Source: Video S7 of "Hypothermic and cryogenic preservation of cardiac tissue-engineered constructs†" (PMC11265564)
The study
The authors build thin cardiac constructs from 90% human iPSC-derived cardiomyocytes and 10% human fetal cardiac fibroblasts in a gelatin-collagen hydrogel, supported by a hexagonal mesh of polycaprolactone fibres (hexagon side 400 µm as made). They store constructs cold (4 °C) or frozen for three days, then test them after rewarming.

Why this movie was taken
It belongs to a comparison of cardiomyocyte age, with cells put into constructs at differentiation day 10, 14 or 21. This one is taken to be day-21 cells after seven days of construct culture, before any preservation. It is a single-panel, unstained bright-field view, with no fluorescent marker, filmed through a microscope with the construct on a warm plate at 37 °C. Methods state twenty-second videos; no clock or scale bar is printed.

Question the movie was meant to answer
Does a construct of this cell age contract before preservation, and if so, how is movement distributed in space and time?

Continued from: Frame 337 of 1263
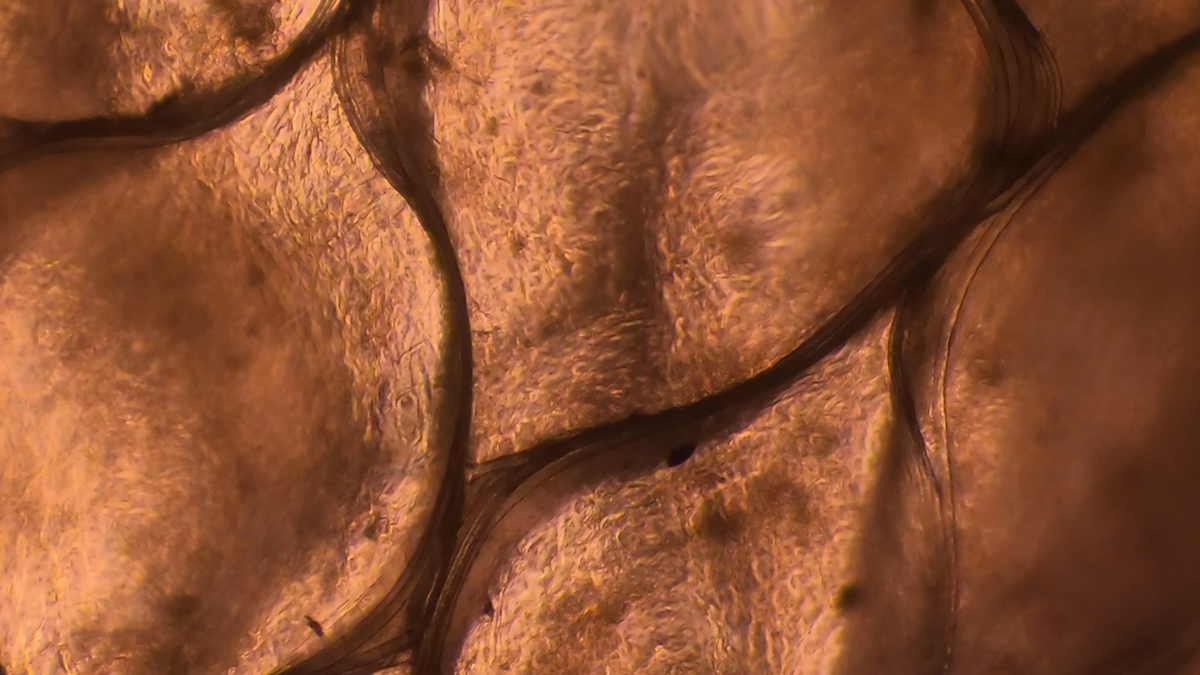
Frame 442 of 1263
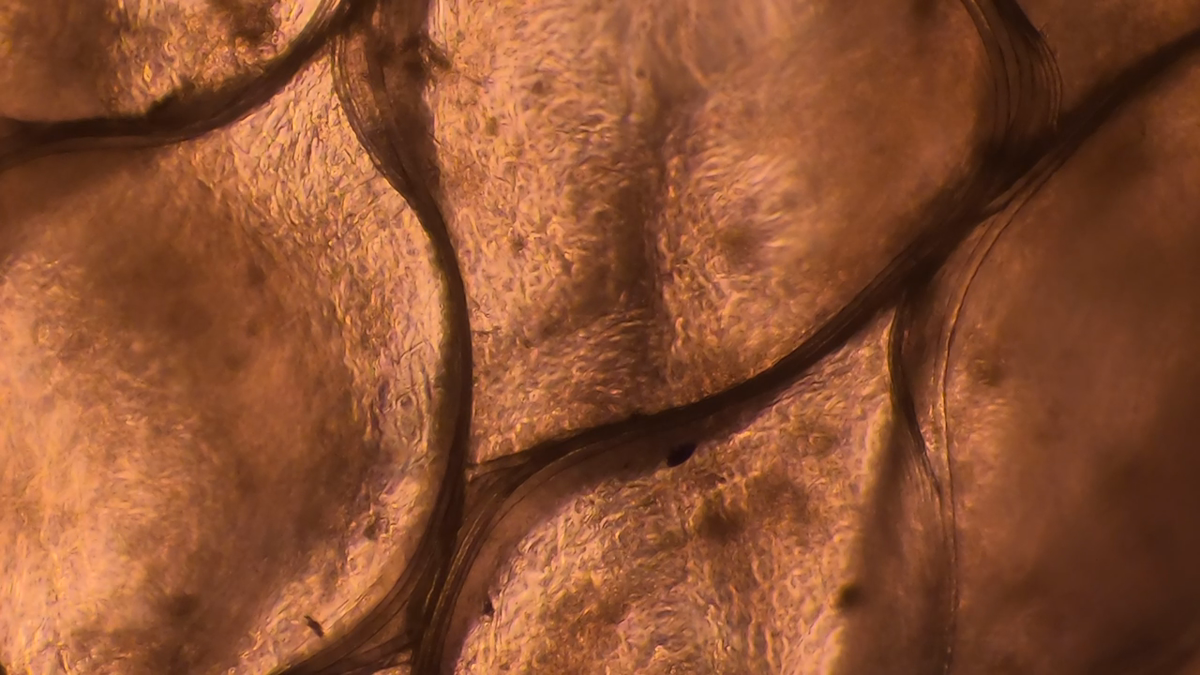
The left-pore patch fires early: its next contraction peaks near frame 355, only about 1.0 s after the last on the assumed twenty-second clip, and a longer pause follows. The lower-pore spot keeps closer to its own pace with a twitch near frame 385. Cells along the curved bundle, the aligned cells of the central pore and the fibres show no beat.

An early beat of full size suggests that sodium and calcium channels had recovered and the sarcoplasmic reticulum had refilled within a second. It may come from a second pacemaker site in or just outside the patch, or from ordinary irregularity; isolated and clustered stem-cell-derived cardiomyocytes both vary in their beat intervals in other work (PMC8178324). Separately, the rounded cell beside the curved bundle begins a slow change of outline while its neighbours stay the same, far too gradual to be a twitch.

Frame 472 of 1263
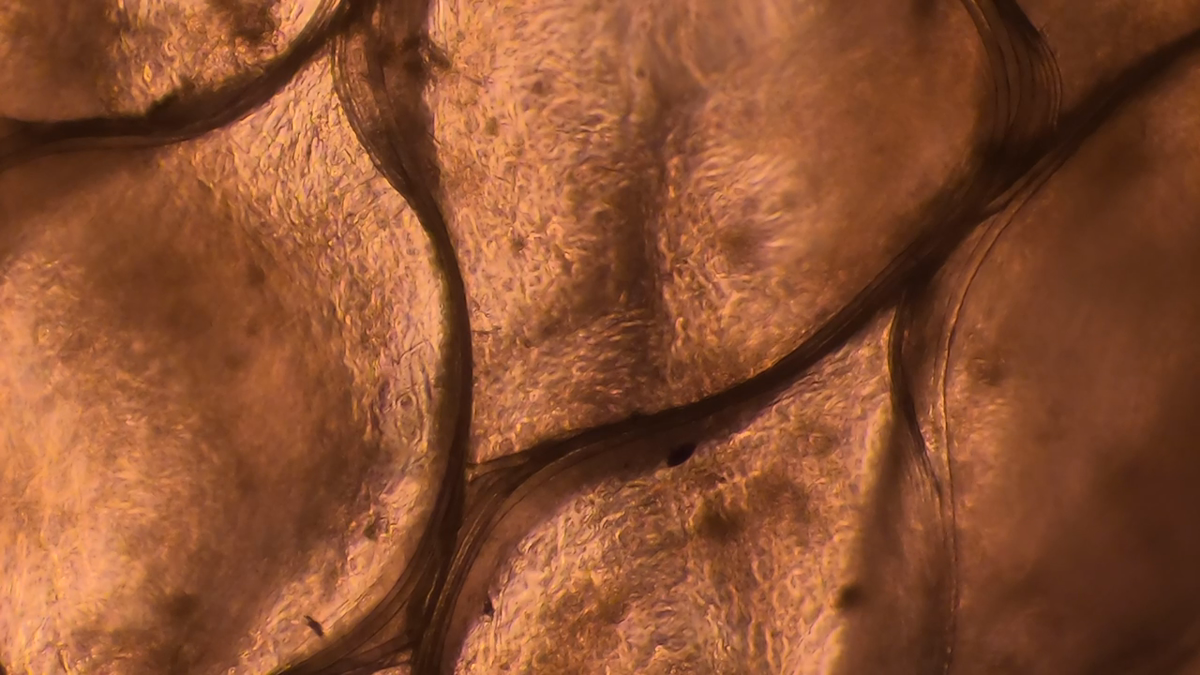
The left-pore patch beats near frame 460, and the lower-pore spot twitches just before it, near frame 454. The junction where the left, central and lower pores meet neither tightens nor opens, and cells on both sides of the curved bundle keep their distance from it, so the force stays local.

On the assumed twenty-second clip, the patch has returned to an interval of about 1.7 s after its early beat. The near coincidence with the spot is probably chance, since their spacing in time has changed from beat to beat. A patch this size works against a gel and fibres that are mechanically continuous with still tissue, so much of its shortening is probably absorbed as stretch of its passive neighbours instead of pulling on the mesh.

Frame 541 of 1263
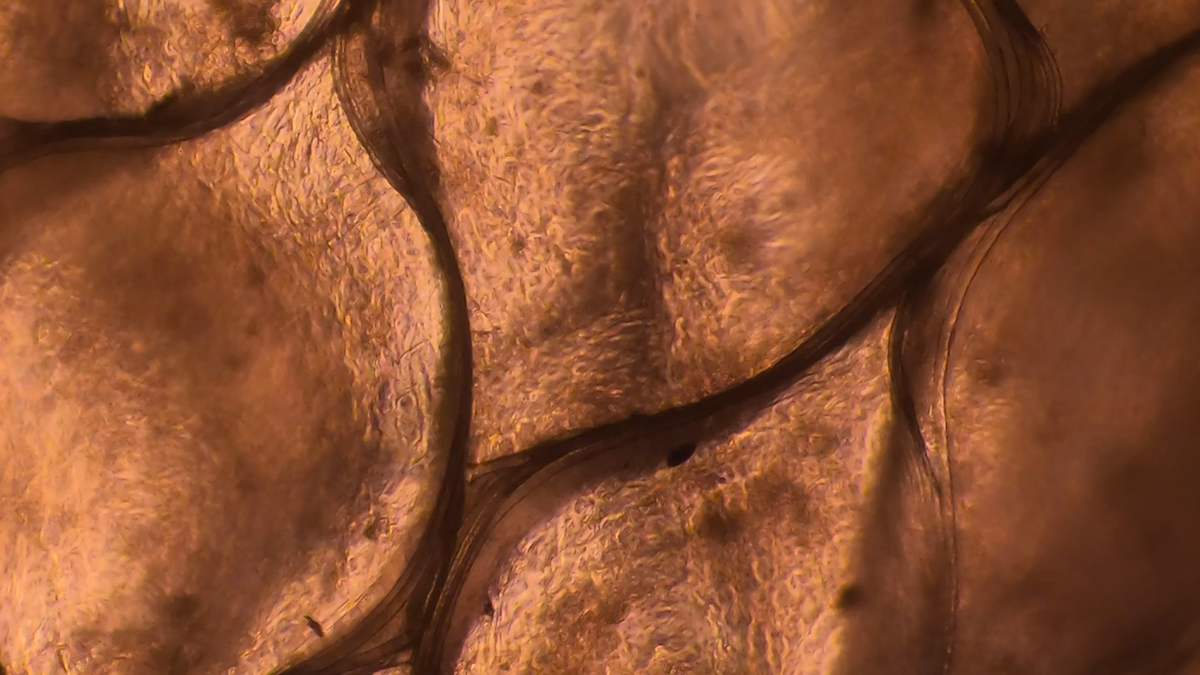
The left-pore patch rests through nearly all of this interval, while the lower pore stays active: its small spot twitches near frame 520, and the fainter movement nearer the bundle comes near frame 484. Cells beside the curved bundle and at the base of the central pore do not contract.

On the assumed twenty-second clip, about 8.6 s have passed. In a well-coupled sheet one impulse would cross these pores within a small fraction of a second and every active cell would move in order. Here the groups fire separately, so excitation is blocked, fades, or meets cells that shorten too little to see. Low connexin 43 has been reported in iPSC-cardiomyocytes (PMC9031673), but this movie shows no junctions. The rounded cell continues to change outline slowly, without its neighbours.

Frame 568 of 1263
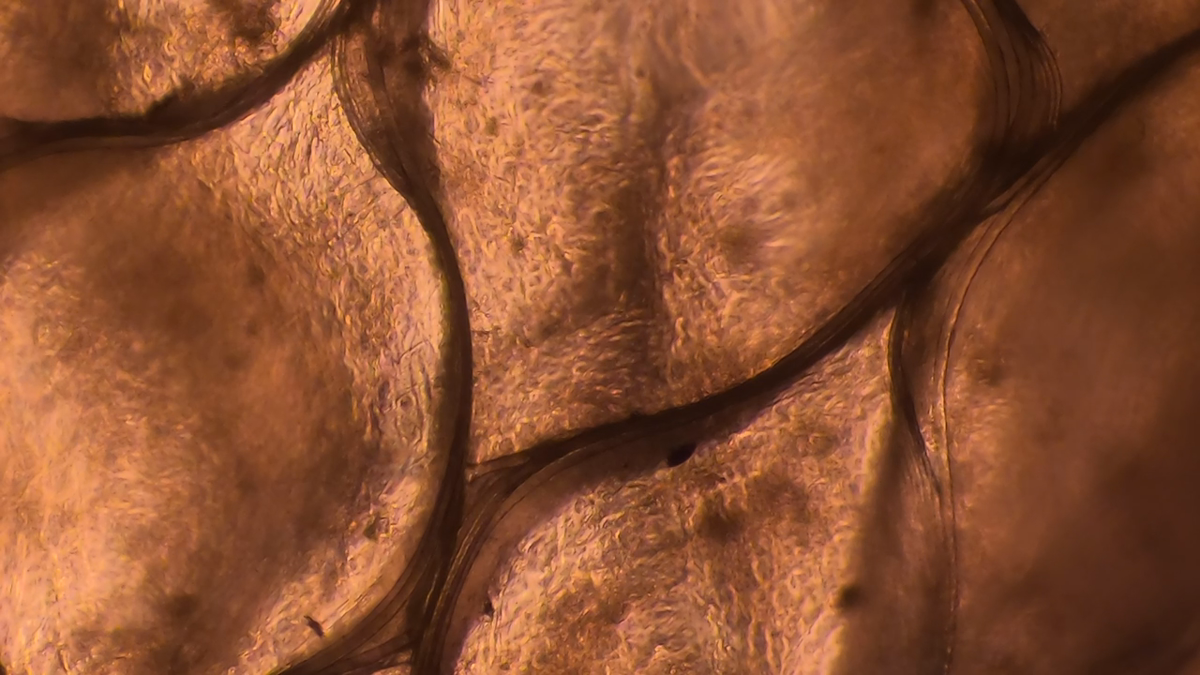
The left-pore patch completes a whole beat: its cells start to shorten at about frame 541, are shortest near 553 and are back at rest by about 568. The lower-pore movement close to the bundle has just come, near frame 544, while the smaller spot stays still. In the central pore, the crease keeps its width and cells on both flanks keep their places.

On the assumed twenty-second clip, shortening takes about 0.2 s and relaxation slightly longer, with half-maximal shortening held for about 0.2 s. That is an ordinary speed for a twitch in warm iPSC-cardiomyocytes, so calcium release and removal in these cells probably work well. The crease would probably fold more easily than stiff fibres, so its stillness suggests that the central pore's cells do not take part rather than beat unseen.

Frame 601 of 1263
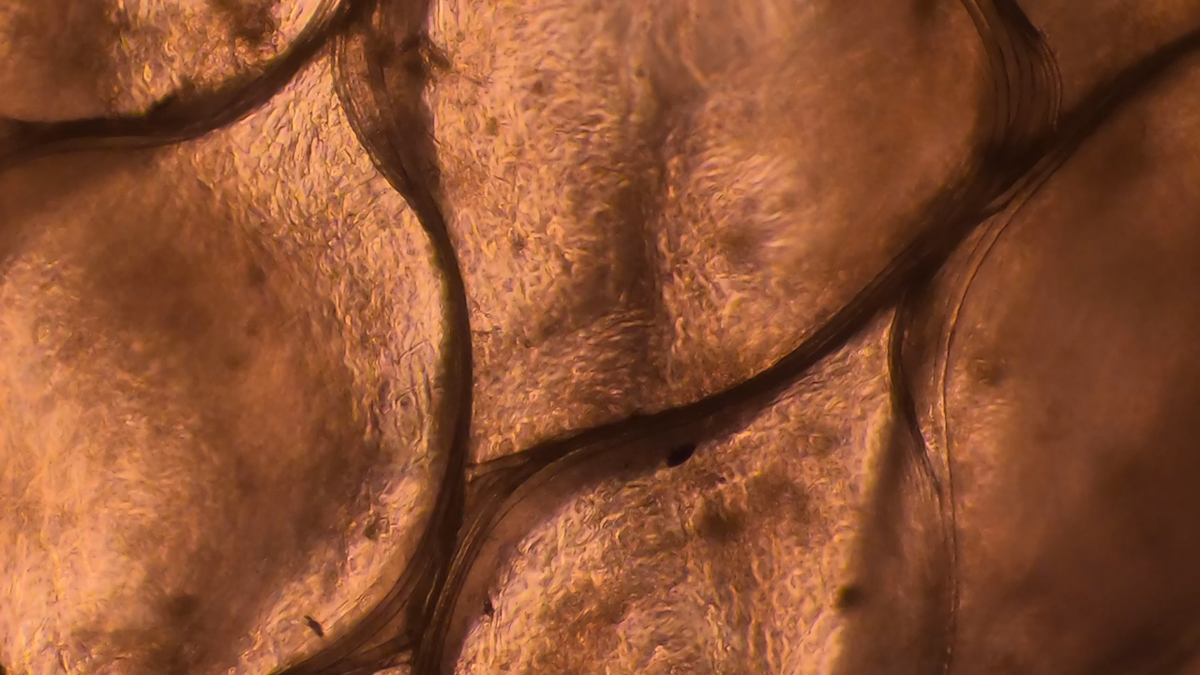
The left-pore patch rests after its beat, and the small lower-pore spot twitches near frame 592. Cells beside the curved bundle and at the base of the central pore hold their spacing from the fibres and crease.

On the assumed twenty-second clip, about 9.5 s have passed. The spot is only about 20 µm across, so it is perhaps one cardiomyocyte or a few, yet it keeps time at a little over one beat per second without help from the larger patch. This regularity argues against random calcium waves, which often spread through overloaded cells without a steady interval, and favours true pacemaking. The surrounding cells do not follow it, which fits weak coupling or a small source facing too many resting cells to bring them to threshold.

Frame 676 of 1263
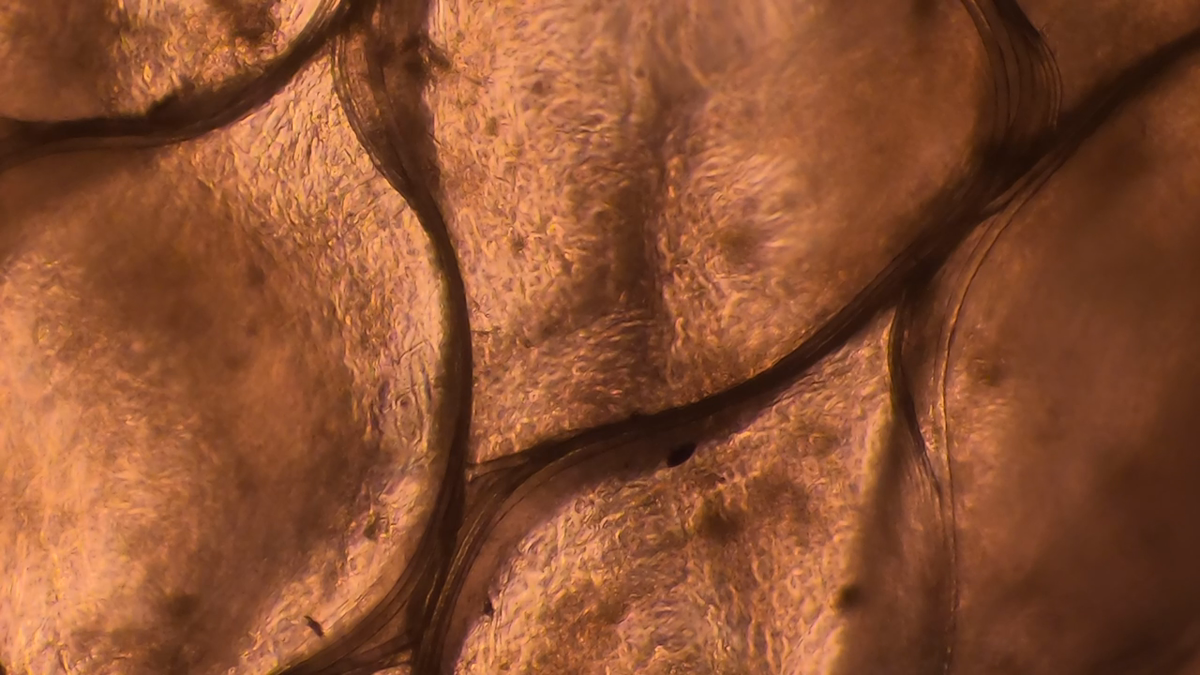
The left-pore patch beats near frame 652, and the small lower-pore spot near frame 670, after the patch this time. The fainter lower-pore movement comes twice, near frames 610 and 673. The aligned cells at the base of the central pore keep their spacing from the crease and bundle, and the dark clump on the lower fibres stays put.

On the assumed twenty-second clip, about 10.7 s have passed. The patch has held an interval of about 1.5-1.6 s for its last two beats, slower than both lower-pore groups. If the groups were well coupled, the patch should be drawn into a common rhythm; it is not. Incomplete rewarming could slow pacemakers, but it would not readily explain why neighbouring tissue at the same temperature keeps a different rate or stays silent.

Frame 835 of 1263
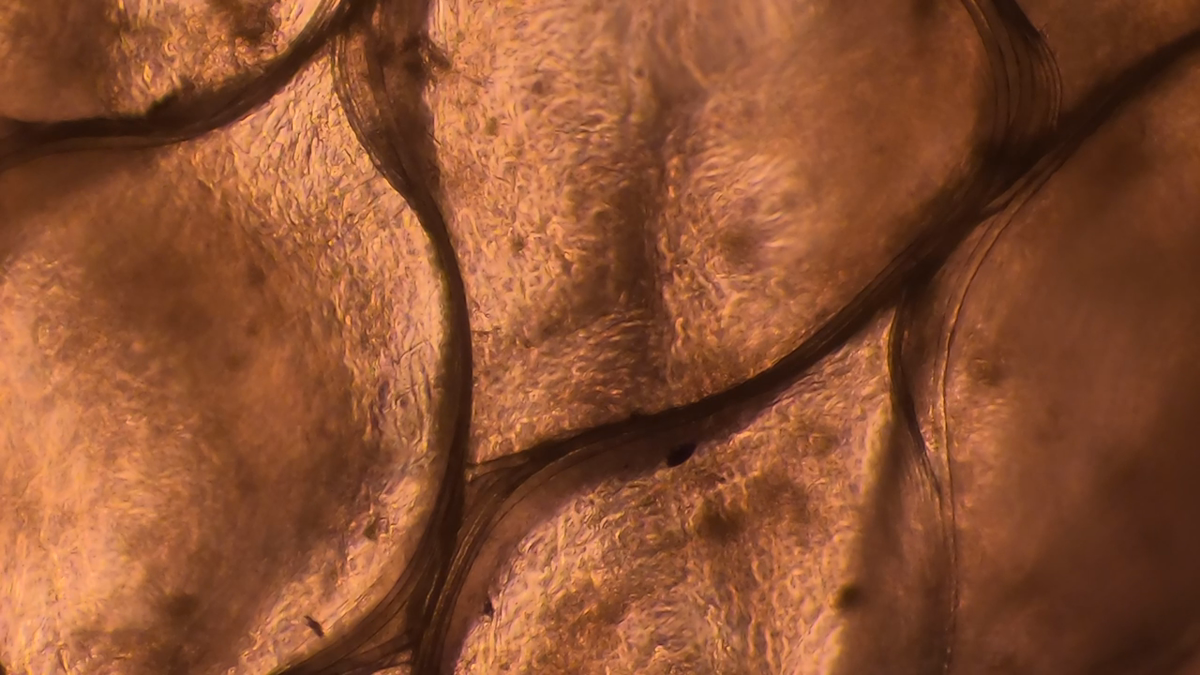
The left-pore patch beats once, near frame 754, and the lower-pore spot twice, near frames 745 and 811. The aligned cells at the base of the central pore keep their spacing from the crease and curved bundle, and the dark clump holds its place, so the beats remain confined to their own small areas.

On the assumed twenty-second clip, about 13.2 s have passed. Cell composition may help to isolate the groups: fibroblasts can divide during a week of culture while cardiomyocytes divide little, and in a small patterned network, adding fibroblasts between cardiomyocytes greatly slowed the signal (PMC3123623). No marker here separates the cell types. The rounded cell beside the curved bundle has become smaller in outline than at the outset; because adjacent cells are unchanged, the cell itself is probably altering shape or tilting.

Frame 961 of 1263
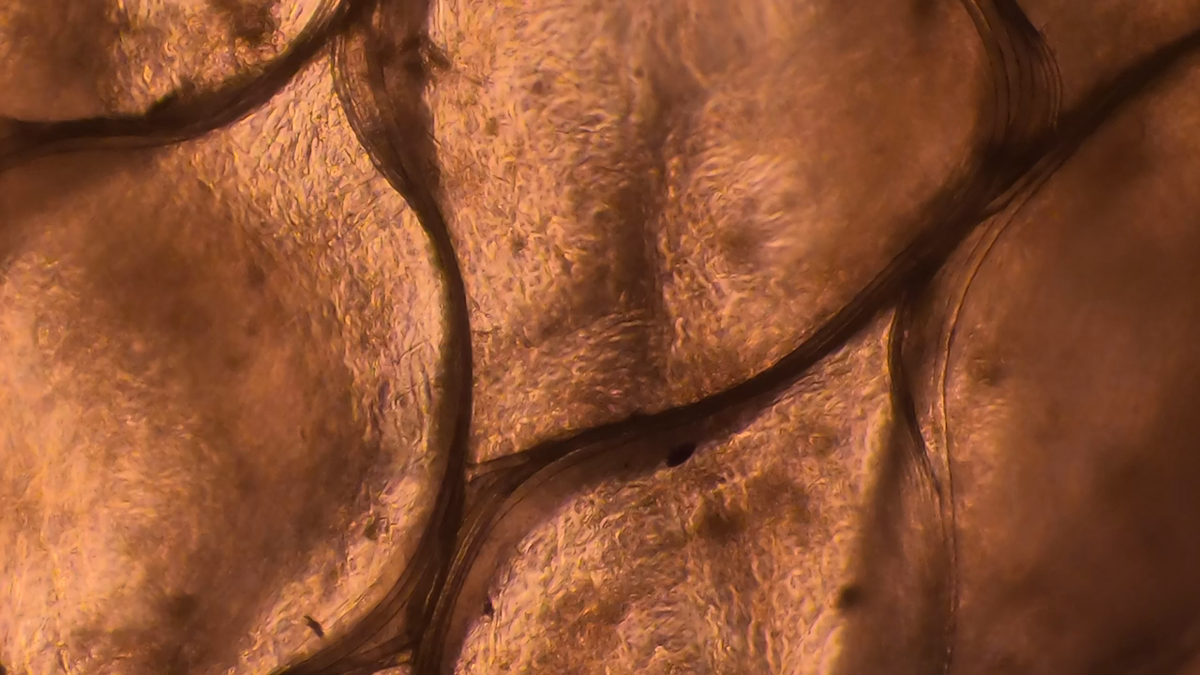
The left-pore patch beats near frame 883 after a long pause of about 2.0 s on the assumed twenty-second clip. The small lower-pore spot happens to twitch at the same moment and again near frame 958, while the fainter movement beside it comes near frames 874 and 937. Cells on both sides of the curved bundle show no twitch.

The patch's intervals therefore vary about twofold, from about 1.0 to 2.0 s, yet each contraction is close to the same size. Its force machinery is steady while the timing wanders, so the irregularity probably lies in pacemaking or in impulses that occasionally fail to enter the patch. The spot keeps a much steadier rate and does not share the pause, which again points to separate control. Only voltage or calcium recording could locate the pacemakers.

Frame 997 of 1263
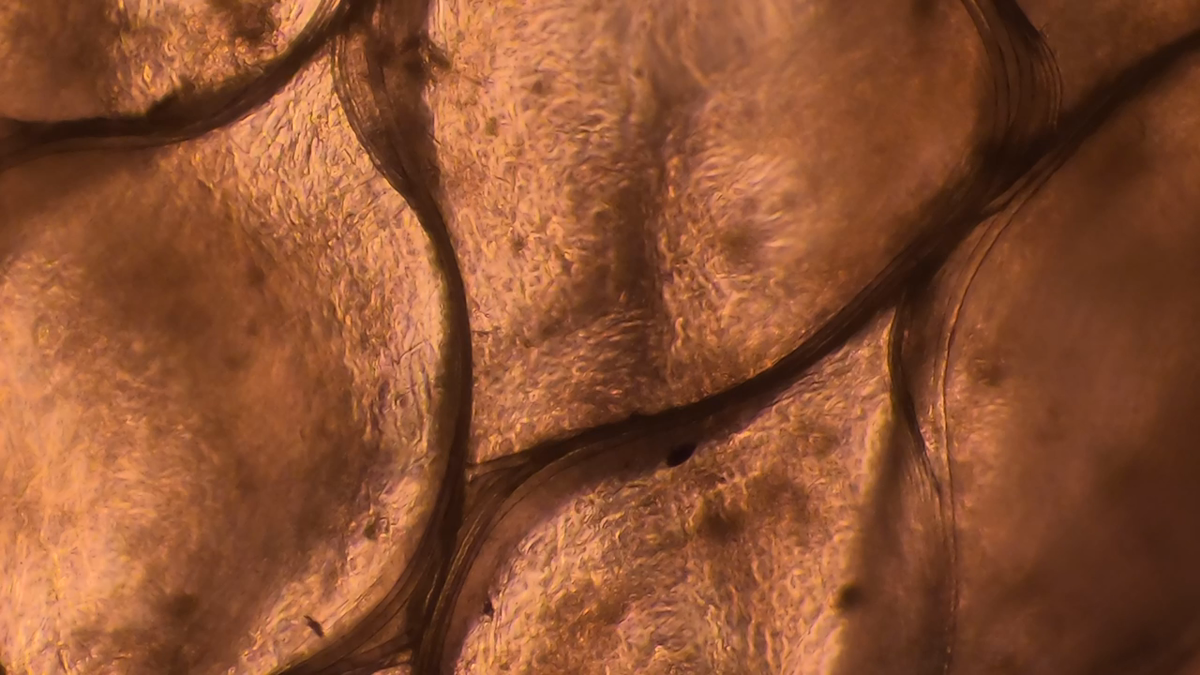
The left-pore patch completes another beat, shortest near frame 982, without any matching pull elsewhere. At the junction of the left, central and lower pores the bundles keep their angle, and the aligned cells at the base of the central pore hold their distance from the curved bundle.

On the assumed twenty-second clip, about 15.8 s have passed, and the patch is back near a 1.6 s interval. The aligned cells offer a useful comparison: cells shortening along a shared axis add their forces, so a beat should be easiest to see among them, yet they stay still while the patch moves in the same recording. They are probably not being activated, although elongated outlines need not mean aligned myofibrils and some of these cells may be fibroblasts.

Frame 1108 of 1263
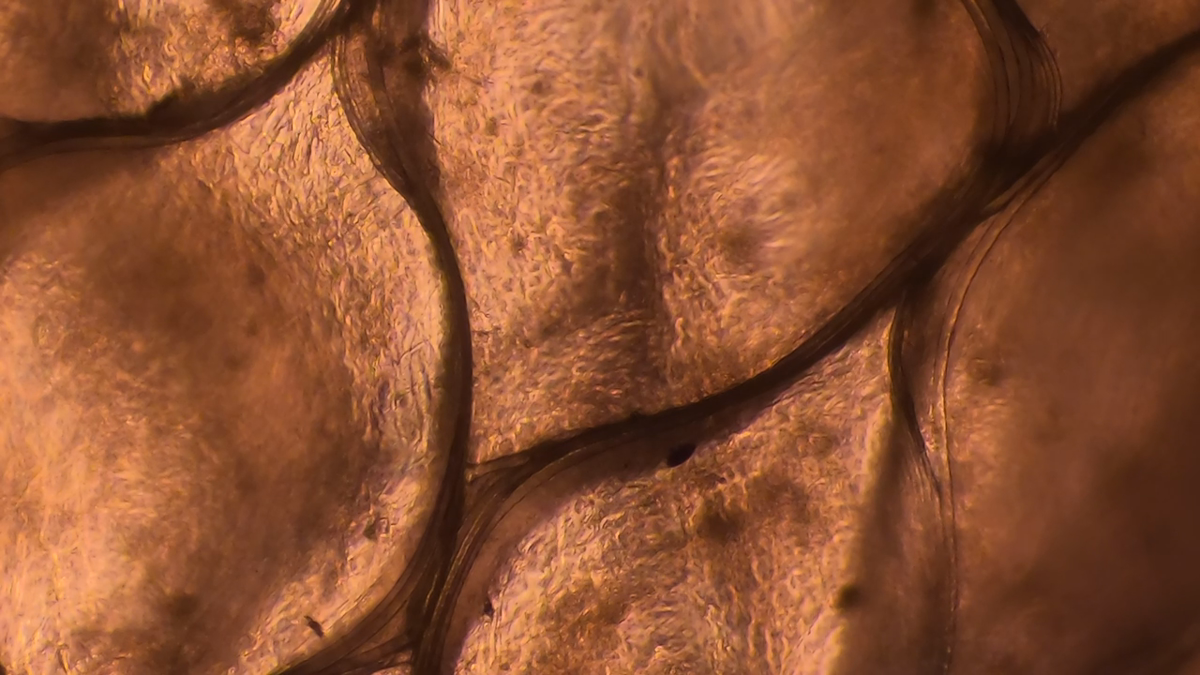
The left-pore patch beats near frame 1075, and the lower-pore spot near frames 1018 and 1093, on either side of it. The fainter lower-pore movement comes near frames 1009 and 1072. Cells along the curved bundle and at the base of the central pore show no contraction.

On the assumed twenty-second clip, about 17.5 s have passed. The active groups show that cells in this construct can pace, release calcium and shorten after a week of culture, so a general failure of excitation or force is ruled out. The silent majority may still differ: some cells may rest without an impulse, some may fire but shorten too little because myofibrils lost in dissociation have not been rebuilt, and some may not be muscle. Calcium imaging would separate these; bright-field stillness cannot.

